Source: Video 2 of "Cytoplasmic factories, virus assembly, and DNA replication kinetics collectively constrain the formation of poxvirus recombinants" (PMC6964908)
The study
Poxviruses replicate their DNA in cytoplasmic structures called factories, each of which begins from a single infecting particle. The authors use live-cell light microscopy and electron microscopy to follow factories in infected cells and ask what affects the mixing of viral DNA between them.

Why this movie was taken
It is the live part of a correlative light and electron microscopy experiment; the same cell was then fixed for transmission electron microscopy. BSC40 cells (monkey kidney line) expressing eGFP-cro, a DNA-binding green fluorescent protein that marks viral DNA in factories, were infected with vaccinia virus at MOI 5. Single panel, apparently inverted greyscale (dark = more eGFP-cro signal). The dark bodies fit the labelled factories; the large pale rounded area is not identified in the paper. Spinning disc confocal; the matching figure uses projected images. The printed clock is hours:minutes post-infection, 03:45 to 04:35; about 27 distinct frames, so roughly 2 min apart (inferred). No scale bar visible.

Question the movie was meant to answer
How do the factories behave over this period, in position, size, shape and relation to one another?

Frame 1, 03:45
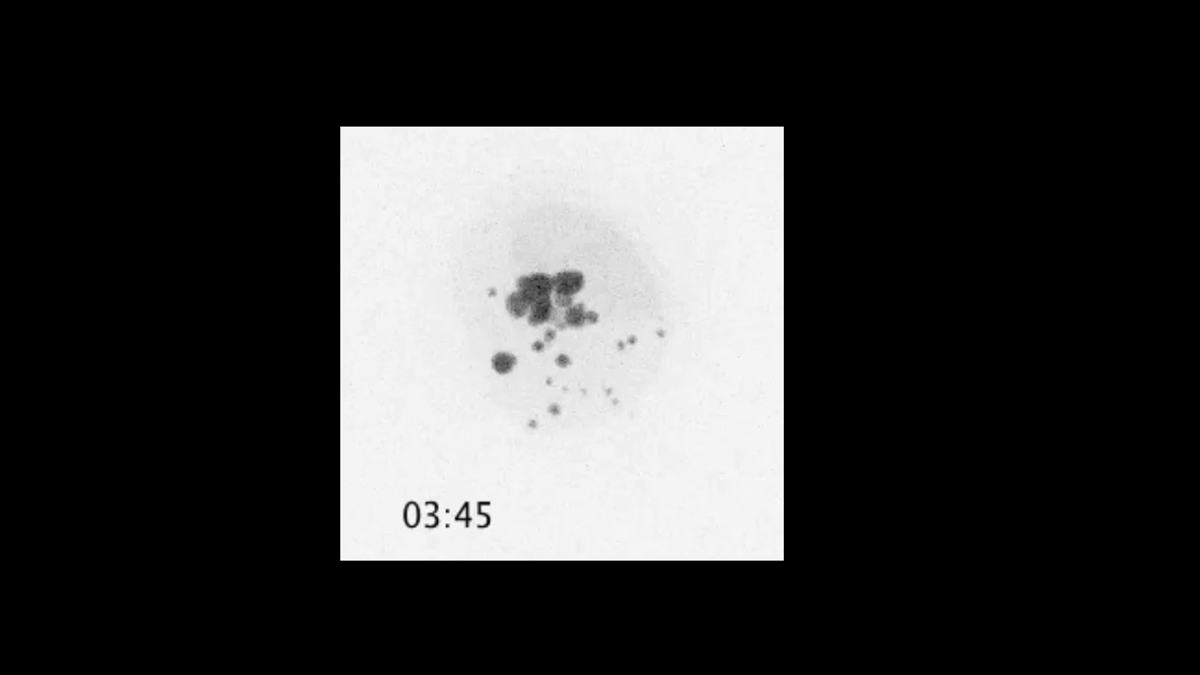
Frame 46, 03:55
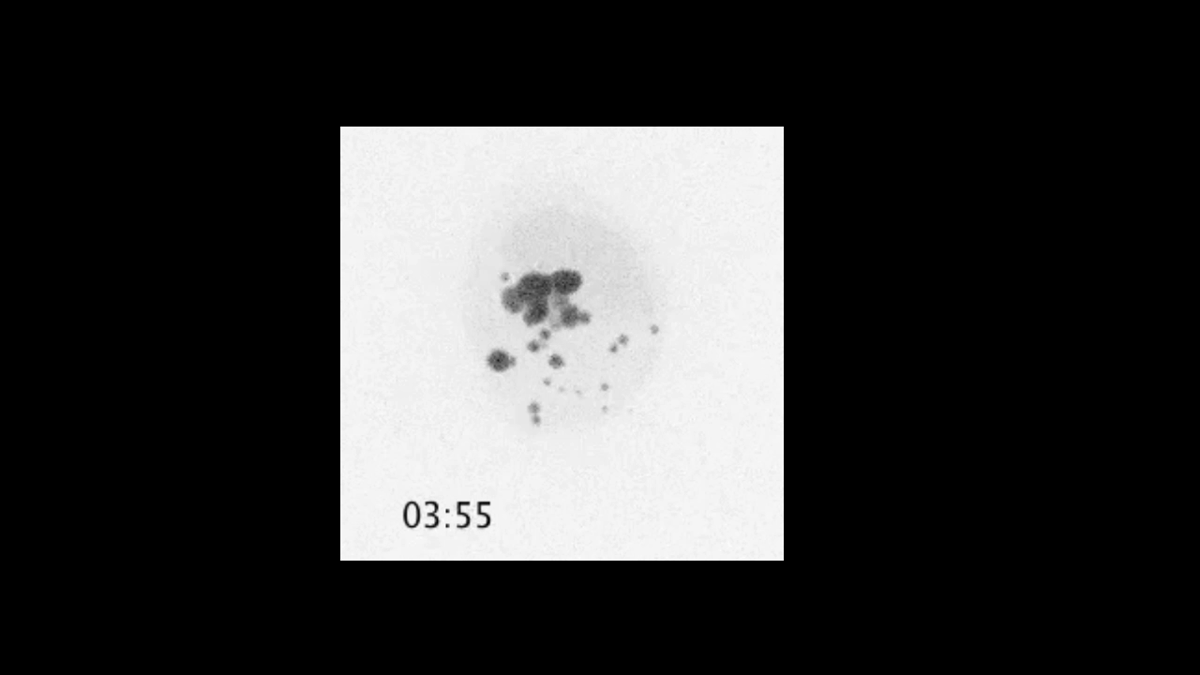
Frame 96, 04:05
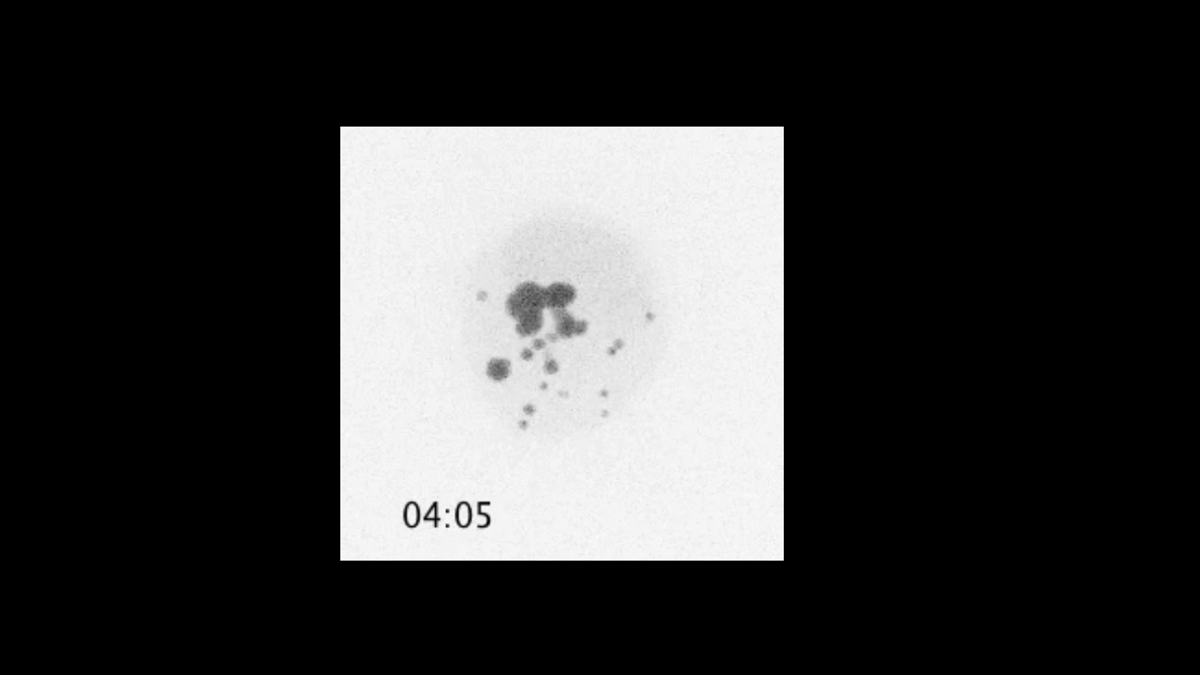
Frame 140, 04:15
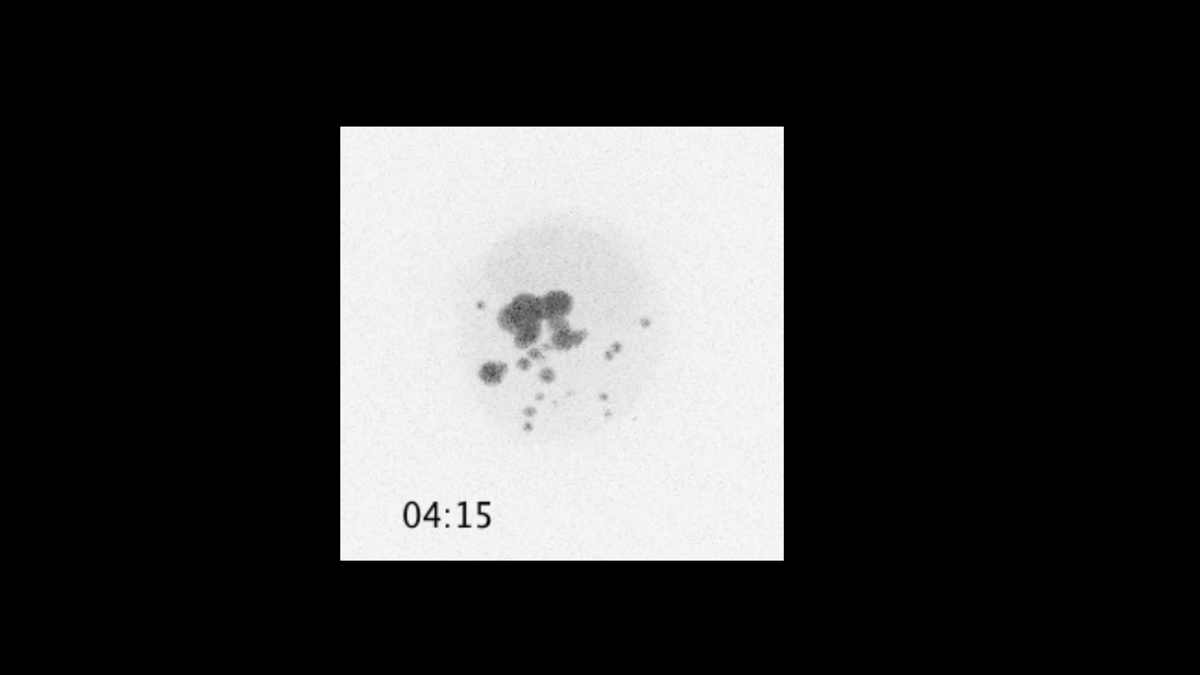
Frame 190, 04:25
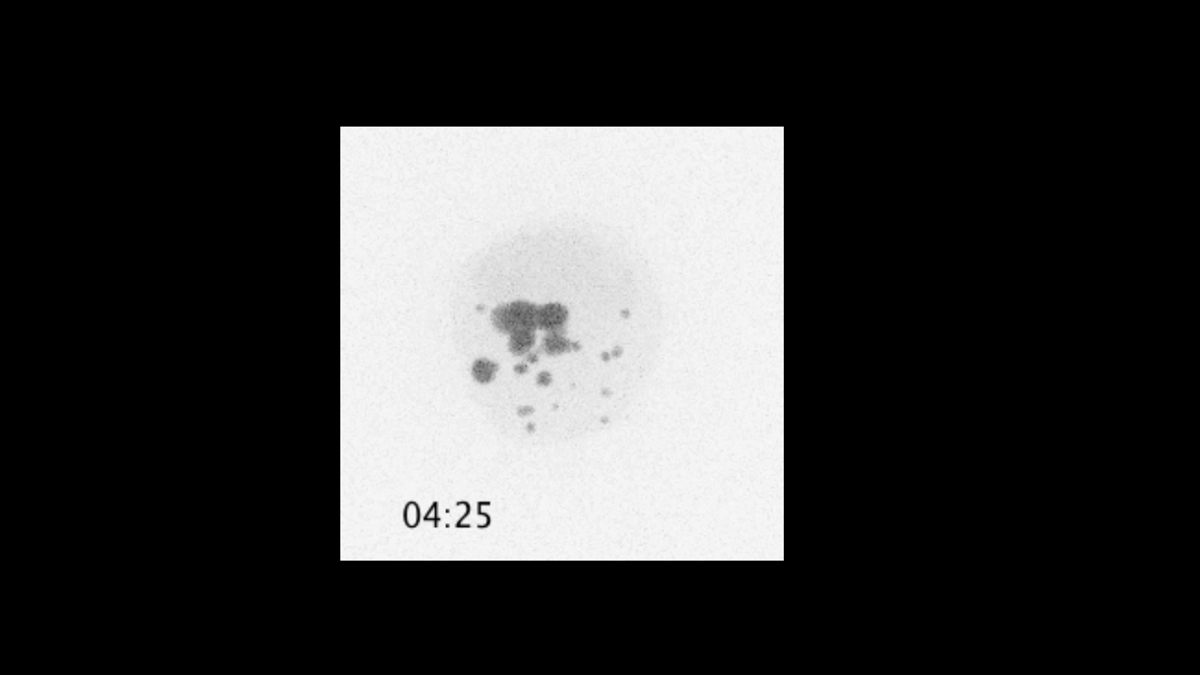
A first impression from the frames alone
A lobe draws out, necks and separates: release of an attached factory or factory fission. Seen: the lobe is attached from 03:45, looks broad at 04:00 to 04:10, tapers at 04:15, becomes a bead on a neck by 04:25, and is separate by 04:35. The detached bead looks smaller than the broad lobe of 04:00 to 04:10. Inference: an attached factory was pulled away through an adhesive strand, possibly leaving some material with its partner, or one DNA mass split in two. Established expectation in the background is that each factory begins from one particle, so fission or partial transfer would break the one-particle, one-factory correspondence. Hiding behind the partner could also explain the change in apparent size.

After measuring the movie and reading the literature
Small viral DNA body leaves its larger neighbour
In one infected cell a small body of viral DNA that touched or overlapped a bigger one at the start of filming ends up about 2 micrometres away with a clear gap, most simply because two separate bodies moved apart rather than because one split.

Two things cannot be tested here: whether the bodies truly touched, since there is no depth series, and whether DNA was left behind, since there is one colour and the signal is too variable. What follows rests on one event in one cell.

Vaccinia virus copies its DNA in cytoplasmic factories, each thought to start from one particle. The first reader saw a small lobe on one factory draw out and detach, and asked whether an attached factory had been released or one factory had split.

The detachment is seen. The movie has 11 distinct images, 5 minutes apart. At 03:45 a small bead sits on the outer side of the factory the authors label 2. It blends with it at 04:00 to 04:10, tapers, hangs on a neck at 04:25, and is separate at 2 of 11 time points, 04:30 and 04:35, one earlier than the reader wrote. Its centre ends about 2 micrometres away.

Splitting is not shown. The bead is already distinguishable at the first time point. Its outer edge then moves inward, from 22 to 16 px, before moving out to 30. The broad lobe is the time of greatest overlap, and putting the detached bead back over its partner reproduces that breadth. Two other small pairs in this cell, and one pair in S4, all separate when first seen, also look joined and later resolve. S3 and S1 gave no convincing case.

Fig 6A is a projection. Fig 6B seems to be a single plane that contains factory 2 but not the bead, which suggests different heights. The cell turned slightly between the images and the paper does not call the panel a slice, so this is supporting only.

Some measurements go the other way. At 03:45 the bead is 13 px tall, against 8 to 10 for the detached bead put back at that position, while other small bodies kept their size. Unlike the comparison pairs, this bead was never seen apart before it was joined. Some loss of material, or budding, therefore stays possible.

The paper prints the event in Fig 6A without comment. It does say that factories may 'dance' and that collisions need not lead to fusion, and it is the nearest known work I opened. What is left as new is the departure of this one body. I found no report of poxvirus factory fission in the open search.

My reading is that two separate bodies overlapped or touched and moved apart (about 78%), with adhesion undecided; fission and partial transfer together are about 15%, and I put the novel case at 10%. It is an ordinary, unremarked event.

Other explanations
1. Real adhesion of two factories, then release without transfer (part of the 78%; not separable from overlap): for, joined appearance for 40 min and tapered tip at 04:15-04:25; against, bead not seen in the partner's plane in Fig 6B.
2. Release leaving material with the partner (about 8%): for, 13 px bead at 03:45 and 8-10 px later, while other small bodies kept their areas (94 to 101 px, 170 to 177 px); against, overlap only 2 px deeper gives 10-17 px in the additive control and combined signal cannot resolve it.
3. Fission of one DNA mass (about 7%): for, a lobe that necks and detaches and no earlier time point with two separate bodies; against, the bead is distinct at the first time point and moves in first, and the MOI 5 cell holds many small bodies of similar size. One movie of one cell cannot exclude it.
4. Imaging artefact (about 7%), such as compression, focus or fading: for, signal falls to 0.74 and the whole movie is compressed; against, the gap is seen at 2 distinct time points with other small bodies still visible.

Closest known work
Nearest: PMC6964908 (source, opened): same cell; collisions without fusion, 'dancing' factories, contacts offset in depth. New here: only that one small body beside factory 2 comes free, with its timing and distances.
PMC4985154 (passages opened): same reporter; apposed factories of two viruses keep boundaries, and summed fluorescence is conserved at fusion; no separation in the passages read.
PMC9415595 (passages opened): with five factories only 2-3 collisions and fusions in 4 h, poor mixing; no separation or fission in the passages read.
PMC5498545 (passages opened): rabies virus factories eject RNP bodies that can seed new factories; an RNA virus imaged at 5 s, an analogy only.
PMC7307154 (not opened, title only): birnavirus factories coalesce; opposite direction.

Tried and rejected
Three-Gaussian fits as a test of bead shrinkage: the put-back control reads one bead anywhere from about 2,100 to 13,500. Combined signal as a test of transfer: scatter too large. Component counts in S3: unstable with fading and background. Following an event in S1: too crowded. A larger factory passing another in S4 at 19 px: saddle only 0.22, so a near pass and not counted. Open-literature searches for poxvirus factory fission or separation: none found, which covers titles and abstracts only.

